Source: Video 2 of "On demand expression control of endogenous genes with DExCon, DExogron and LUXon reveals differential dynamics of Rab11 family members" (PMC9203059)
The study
The authors use CRISPR knock-in to place a doxycycline-inducible promoter (TRE3GS) and a fluorescent protein at the start of endogenous genes ("DExCon"), so that the tagged protein is meant to be made on adding doxycycline. They apply it to Rab11 family GTPases, which act in vesicle trafficking and recycling endosomes.

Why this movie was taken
It is part of testing the tool for live imaging. Human A2780 ovarian cancer cells carry both knock-ins, mNeonGreen-Rab11a (green) and mCherry-Rab11b (red), and stably express LifeAct-iRFP670 (blue, labels F-actin). Doxycycline was given for 24 h. Spinning disc confocal, 63×, one frame every 2 s, 7 min in total. Scale bar 20 µm. Panels, judged from labels and colours: top left, LifeAct; top middle, Rab11a with LifeAct; bottom left, Rab11b with LifeAct; bottom middle, Rab11a with Rab11b; large right panel, merge of all three.

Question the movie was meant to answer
Where are induced Rab11a and Rab11b in living cells, how do they behave over minutes, and is their signal suitable for rapid live imaging?

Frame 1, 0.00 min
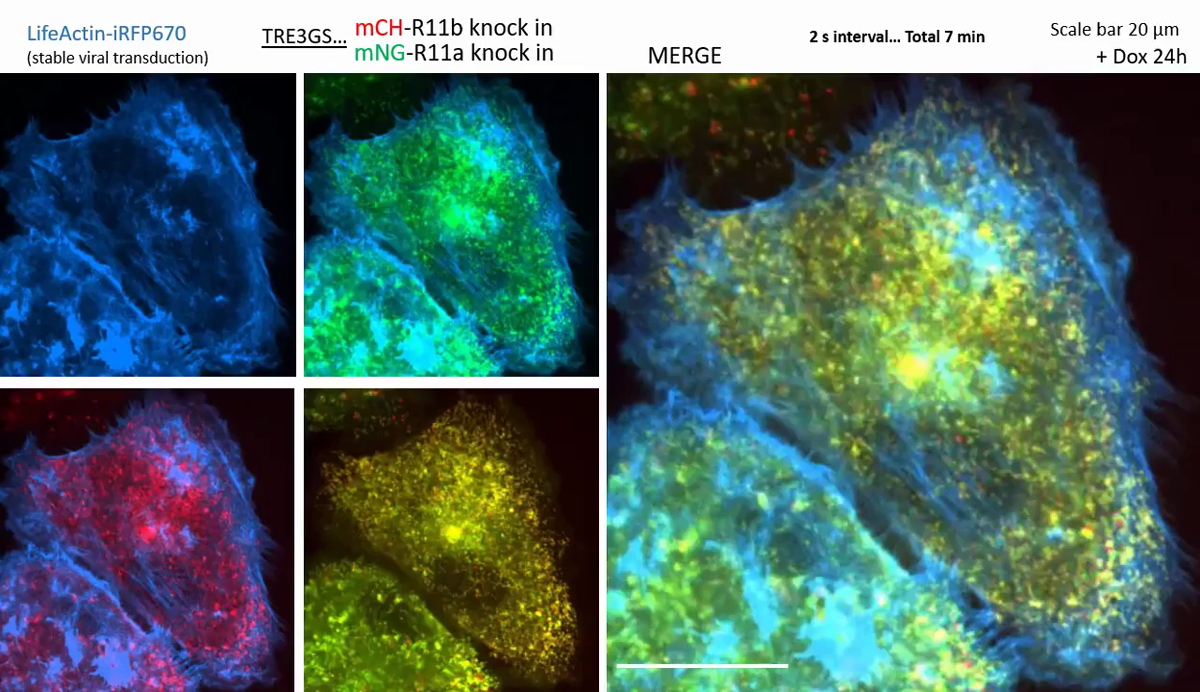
After 24 h of doxycycline, these A2780 cells are making tagged Rab11a and Rab11b from their own gene loci, and both GTPases sit on membranes throughout the cytoplasm. From other work, GTP-bound Rab11 anchors in recycling endosome membranes through its lipidated tail and recruits effectors, including FIPs that link vesicles to myosin V and microtubule motors. These carriers return internalised receptors and integrins to the surface, often via a pericentriolar recycling compartment. Because TRE3GS drives transcription here, protein levels reflect induction rather than native regulation.

In the central cell, mNeonGreen-Rab11a and mCherry-Rab11b share many small puncta, extending to the cell margin, and both concentrate in one compact central cluster, probably that pericentriolar compartment. Some puncta are dominated by one paralogue, so the overlap is incomplete. The adjoining cell carries relatively more Rab11a signal than Rab11b, suggesting that the ratio of the two varies between cells. LifeAct shows a spread, adherent cell with stress fibres, cortical bundles and spiky edges, plus dense actin patches; a third cell has Rab11 puncta but little LifeAct.

A single frame cannot show transport. Imaging every 2 s will test whether the puncta move, whether the paralogues travel together, and whether the central cluster persists.

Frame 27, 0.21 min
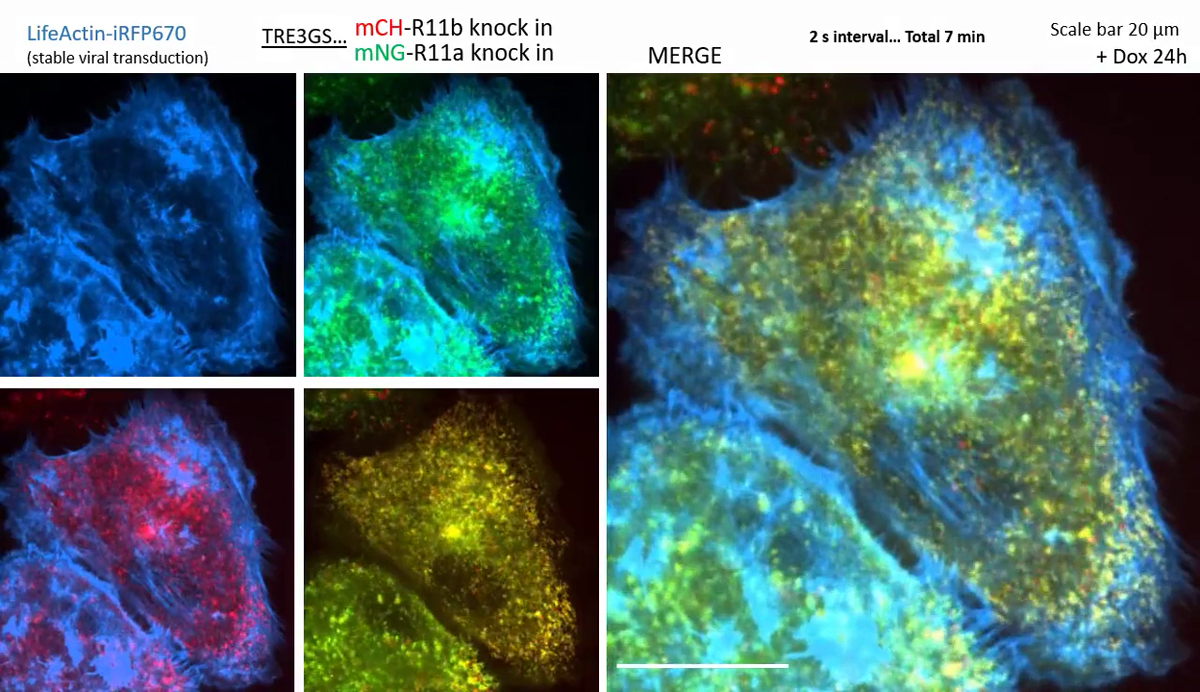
Recycling membranes are rearranging within seconds while the cell's larger architecture holds. Over about 12 s, the fine Rab11a/Rab11b pattern in the central cell reshuffles, with many puncta shifting, appearing or fading. This probably combines short motor-driven steps, tethering and movement in and out of the focal plane; the puncta are too crowded to follow most individually, so I cannot assign directions. A Rab11b-rich punctum beside the stress fibres is an exception, staying almost in place, perhaps because it is tethered or between runs.

The central cluster keeps its position and both paralogues, so it behaves as a lasting compartment rather than a chance crowding of vesicles. It lies beside a Rab11-poor oval, probably the nucleus with stress fibres passing across it, which supports the pericentriolar reading. Stress fibres and the cell border barely change, so actin remodelling or cell movement cannot explain the reshuffling. Puncta look slightly dimmer, but bleaching or focus could cause that.

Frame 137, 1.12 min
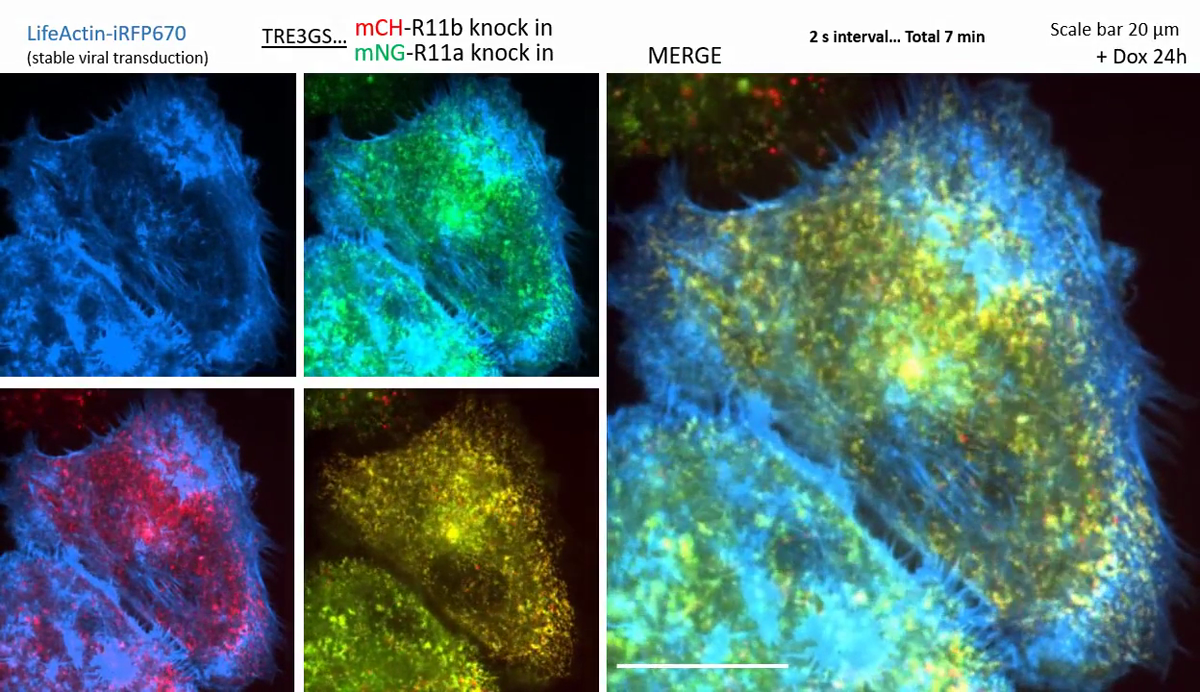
Actin remodels over this minute too, but as separate local patches. Beside the central cluster, the LifeAct-rich patches on its free-margin side break up while new spots appear on its nuclear side from about 0.5 min, so actin here relocates by a few micrometres rather than simply disappearing. The large upper patch spreads toward the free margin, and another patch builds at the cell's far corner beside the adjoining cell. Assembly at one edge with disassembly at another would explain this. In other cells, ventral actin waves containing Arp2/3 travel at about 1.6 µm/min (PMC3206032); these patches may be similar, but could also be dorsal. The stress fibres over the probable nucleus persist, as expected of bundled actin.

Along the border with the adjoining cell, the upper part of the narrow cleft begins to fill with LifeAct signal, while spikes spanning the rest become more distinct; they could be filopodia or retraction fibres.

Rab11 puncta keep reshuffling, yet the shared cluster stays beside the nucleus as nearby patches come and go, so those patches are probably not what holds it; microtubules are a likelier anchor, though unlabelled here. The Rab11b-rich punctum over the nuclear region also barely moves, favouring tethering over a brief pause.

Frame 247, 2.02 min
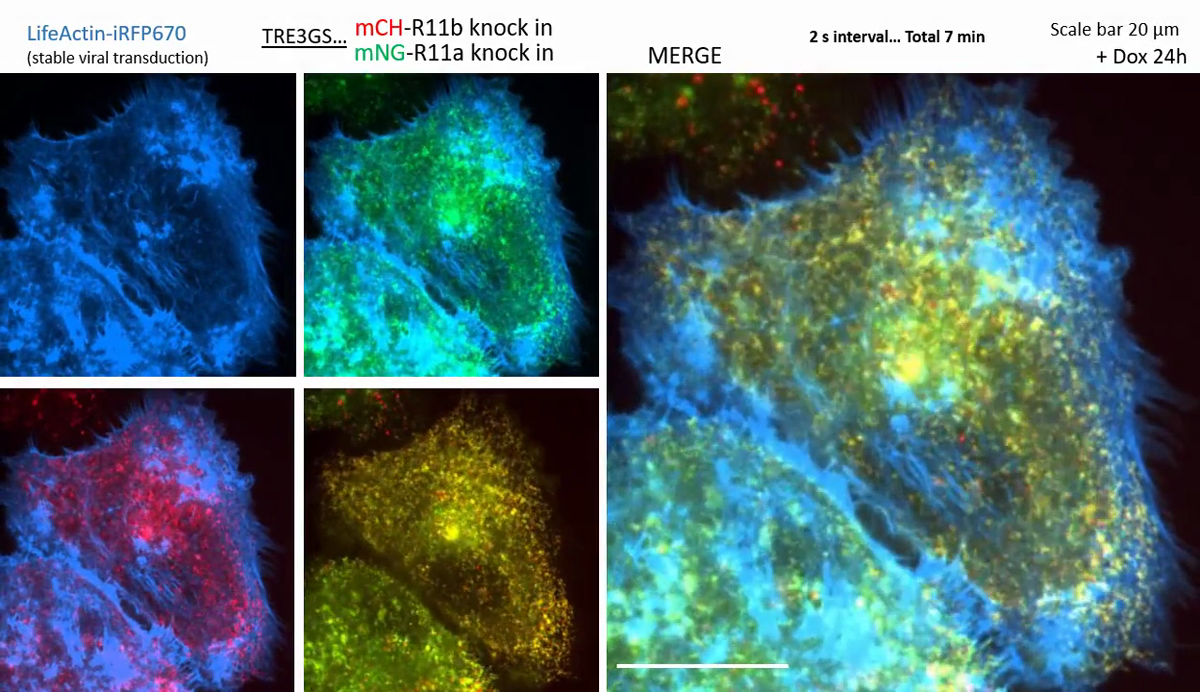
Actin patches are assembling in several places at once, so the earlier break-up beside the cluster was not a one-way loss. LifeAct builds a compact patch against the nuclear side of the Rab11 cluster, a new one appears in the lobe at the side corner from about 1.25 min, and the far-corner patch keeps growing. The large upper patch instead dissolves on its inner side while persisting nearer the free margin, so it drifts outward as it fragments. The adjoining cell's dense, star-like patch opens into a scattered network. Local bursts of assembly and disassembly, perhaps propagating as waves, would explain this, although the regulators are not labelled. Stress fibres over the probable nucleus persist.

At the far corner, the thin ruffled edge pulls back a little. Where the side corner meets the adjoining cell, LifeAct-rich processes thicken and branch across the seam, but the corner's outer edge does not clearly retreat, so they could be filopodia or adhesive contacts. The upper part of the border cleft is now largely filled.

The shared Rab11a/Rab11b cluster holds its place while actin accumulates against it, which again makes these patches an unlikely anchor. Peripheral puncta keep reshuffling, while the Rab11b-rich punctum remains fixed.

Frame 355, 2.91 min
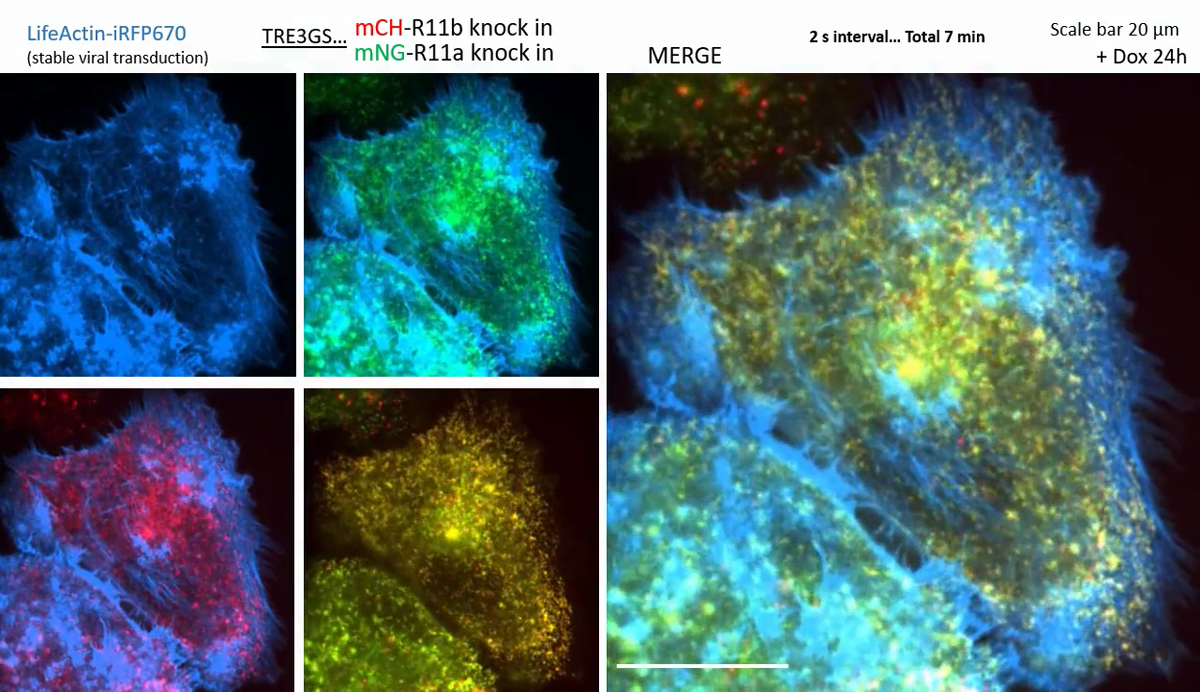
The border between the two cells opens again near their junction. A pocket poor in LifeAct and Rab11, which had filled by about 2 min, reappears from about 2.5 min and is wider than the earlier slit, with fine actin strands running into it. Actin along the border becomes a denser, continuous band, and the spikes across the older gap become distinct again. Local retraction, with attached membrane drawn into retraction fibres, would explain this; actomyosin tension is a likely cause, but a thinning or lifting edge could look similar, because the pocket is not as dark as the space outside the cells.

Inside the central cell, a long curved actin bundle emerges between the cluster and the side margin from about 2.2 min and then persists, along with a short straight one that lengthens. Patch turnover also continues: actin spreads along the nuclear side of the Rab11 cluster, the side-corner patch elongates, and the large upper patch shrinks further toward the free margin.

The Rab11a/Rab11b cluster and the Rab11b-rich punctum still hold position, so the border change has not displaced them.

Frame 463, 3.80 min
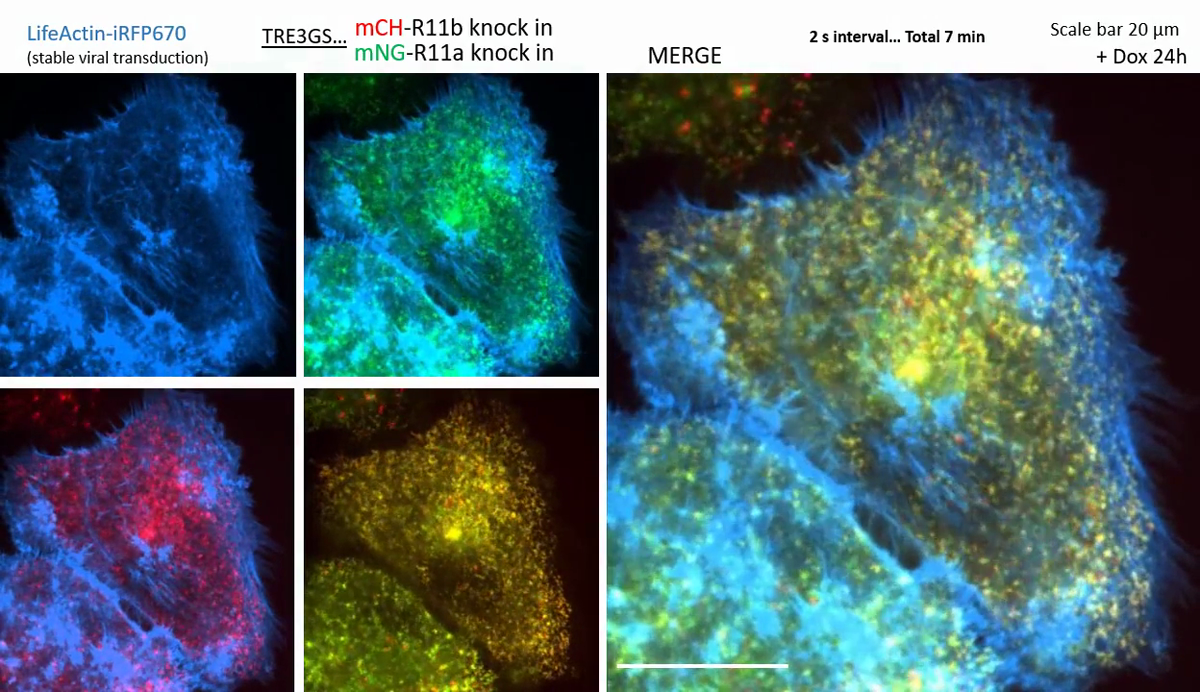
The pocket near the junction closes again, so that opening was transient, while the older gap along the border stays open. The pocket fills with faint LifeAct signal by about 3.2 min, and a fan of short actin processes then spreads from the junction over that area. A thin protrusion re-covering the space would explain this, although I cannot tell which cell sends it; an edge settling back into focus is an alternative. The older gap keeps or slightly increases its size, but the strands bridging it become less distinct, suggesting that some tethers are lost. The dense actin band along the border also loosens.

Inside the central cell, the long curved bundle is still present, so it lasts longer than the patches' fine detail. The large upper patch has lost much of its area and survives mainly near the free margin. The patch near the side corner becomes more compact, while patches beside the Rab11 cluster keep changing shape.

Shared Rab11a/Rab11b puncta become more evident between the border and the probable nucleus, perhaps arriving carriers or a focus shift. The cluster and the Rab11b-rich punctum remain in place.

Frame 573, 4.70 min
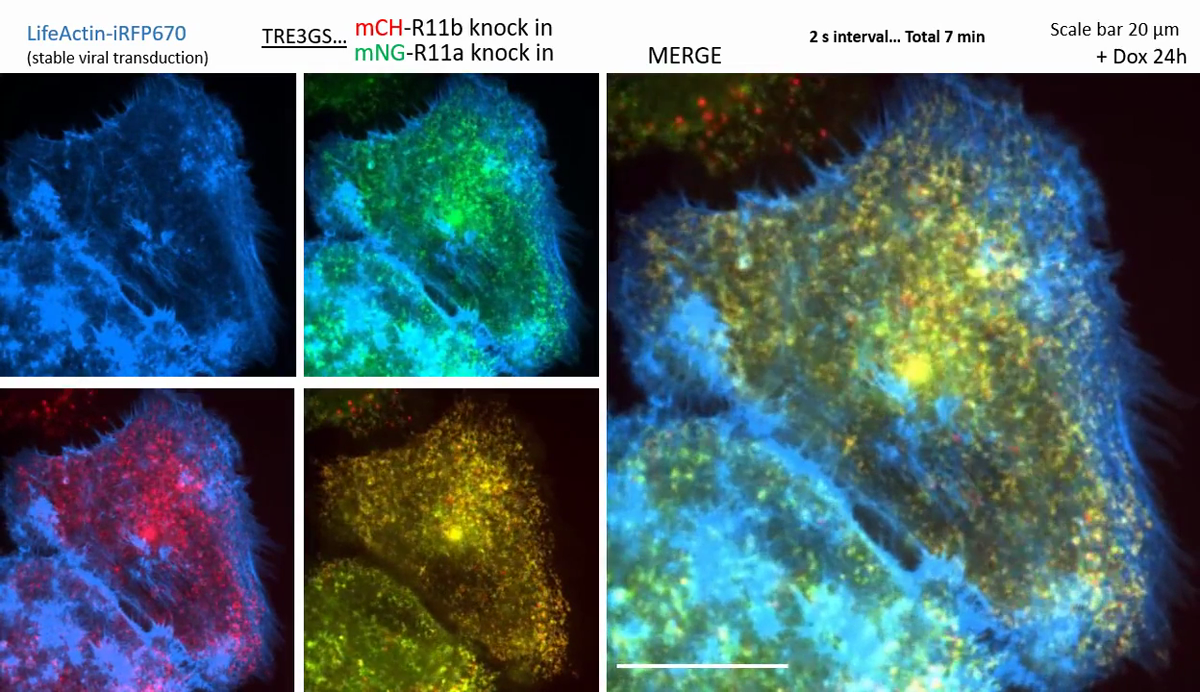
The contact between the cells gives way at another point. From about 4.0 min a pocket poor in Rab11 opens between the side corner and the adjoining cell, reaching about 11 µm² by 4.6 min, as the corner's actin patch condenses behind it. Local retraction would explain this, though a lifting edge could look similar. The older gap stays open, and the fan of processes at the junction shrinks.

A compact actin ring, about 1 µm across, forms near the concave edge from about 4.0 min, and Rab11a and Rab11b begin to gather on it. It may be a small macropinosome or another actin-coated vesicle; no marker here identifies it. The curved bundle fades after about 4.1 min, actin beside the Rab11 cluster begins to fragment, and stress fibres over the probable nucleus become less distinct.

At 4.12 min a spot carrying both paralogues shows its Rab11b and Rab11a images about 1.5 µm apart, but it is a single shared spot just before and just after, near the two positions. One carrier moving between sequential channel exposures explains this best, so here Rab11a and Rab11b travel together, probably by motor transport. The shared punctum group beside the nucleus persists, as do the cluster and the Rab11b-rich punctum.

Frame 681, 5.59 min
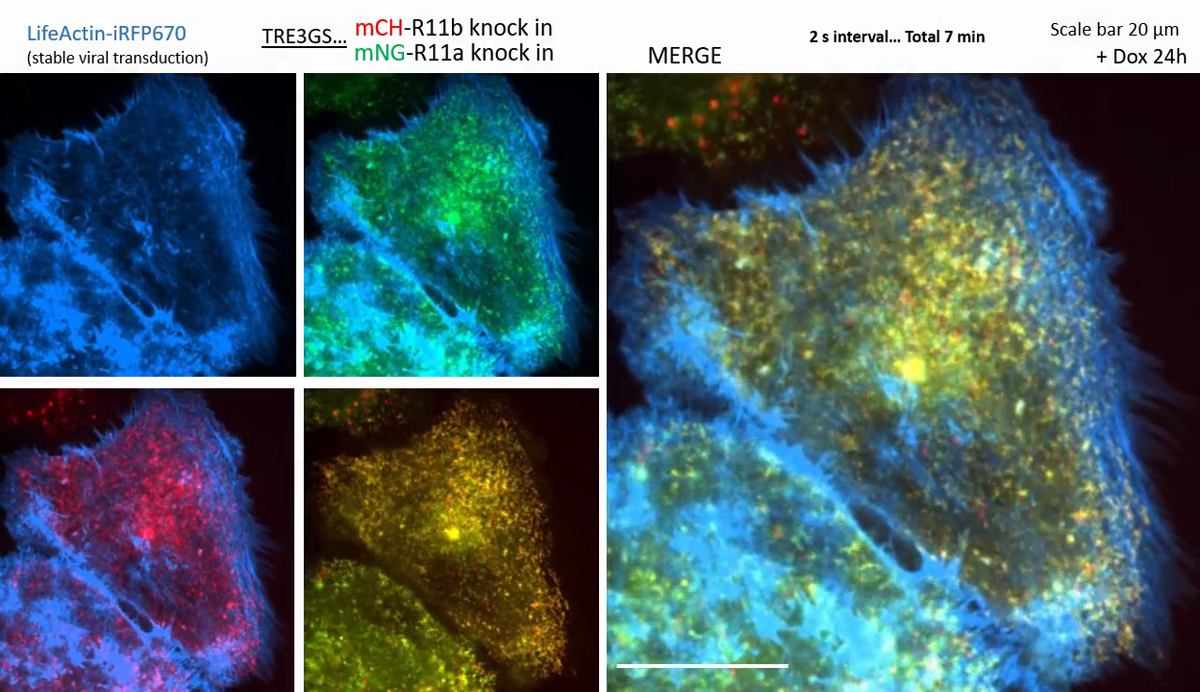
Actin consolidates along the cell's edges while patches inside dissolve. Along the free outer margin, a straight LifeAct bundle sharpens at the upper shoulder from about 5.1 min and persists, and a rounded, actin-lined lobe bulges outside it, like a small ruffle or bleb. At the concave edge facing the third cell, a short bundle appears by 5.44 min, running inward from the margin. Myosin-driven bundling of cortical actin would explain both bundles, although myosin is unlabelled.

The side-corner patch elongates into the cell-cell border as a more continuous band, and the pocket beside it stays open. The large upper patch has largely dispersed, and actin beside the Rab11 cluster falls to one compact patch with fine fibres. The older gap stays open, with a bridging strand again distinct.

The small actin ring near the concave edge loses LifeAct while Rab11a and Rab11b peak there at about 5.2 min, some 0.4 min after the actin. This order fits a vesicle shedding its coat and joining the recycling pathway, but no cargo shows it. Two bright shared puncta then hold nearly still, one beside the nucleus from about 5.35 min and one between the cluster and side corner from about 5.5 min, so carriers with both paralogues can pause. The cluster remains stationary.

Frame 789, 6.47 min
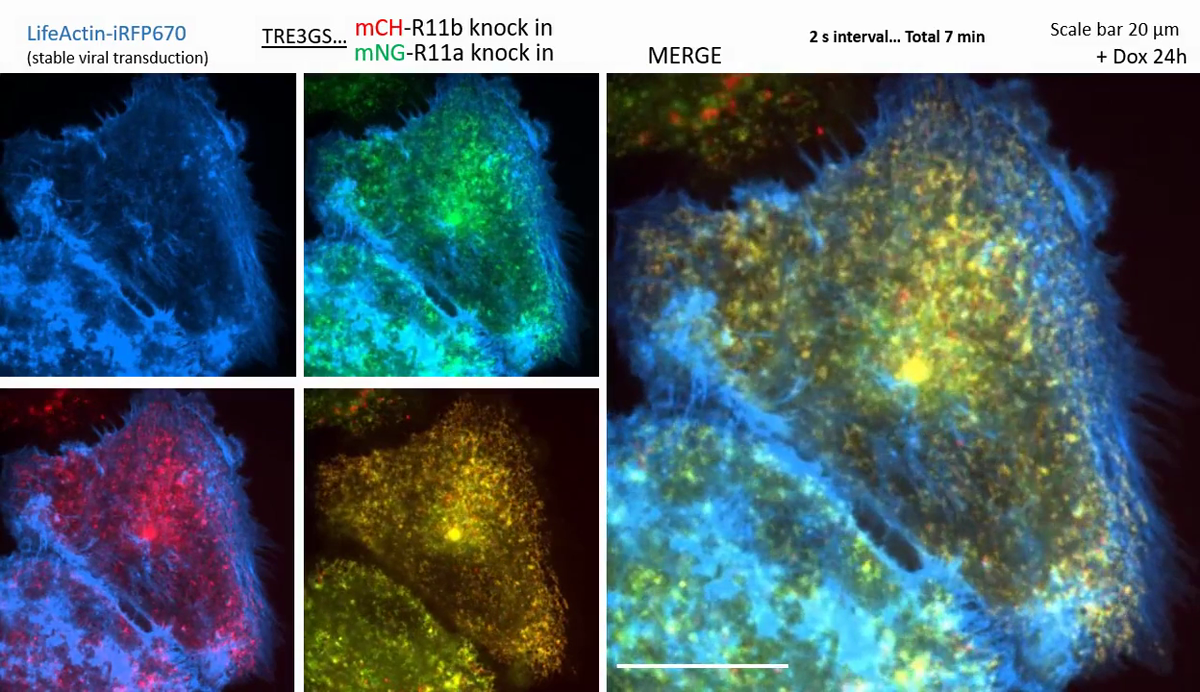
The last compact actin patch beside the Rab11 cluster comes apart from about 5.7 min, leaving faint strands, while linear actin structures gain prominence. Thin curved bundles lengthen inward from the cell-cell border by about 6.2 min and remain visible. Stress fibres over the probable nucleus become somewhat clearer again, so their earlier dimming was probably a focus effect rather than loss. Actin may be shifting from patch-like networks into bundles, but LifeAct cannot identify the nucleators or show that the same filaments are reused.

At the side corner, the pocket beside the adjoining cell refills, from about 11 to 3 µm², as the actin patch narrows and fine processes, one of them looped, cross the space. Protrusions re-covering it would explain this better than retraction fibres left behind. The concave edge facing the third cell advances by nearly 1 µm, and the lobe on the free margin persists. The older gap stays open.

The Rab11a/Rab11b cluster remains in place without its neighbouring patch, again arguing against that patch as its anchor. The shared punctum beside the nucleus weakens after about 6.1 min, perhaps leaving focus or moving on, while the one between the cluster and side corner stays parked. The Rab11b-rich punctum also persists.

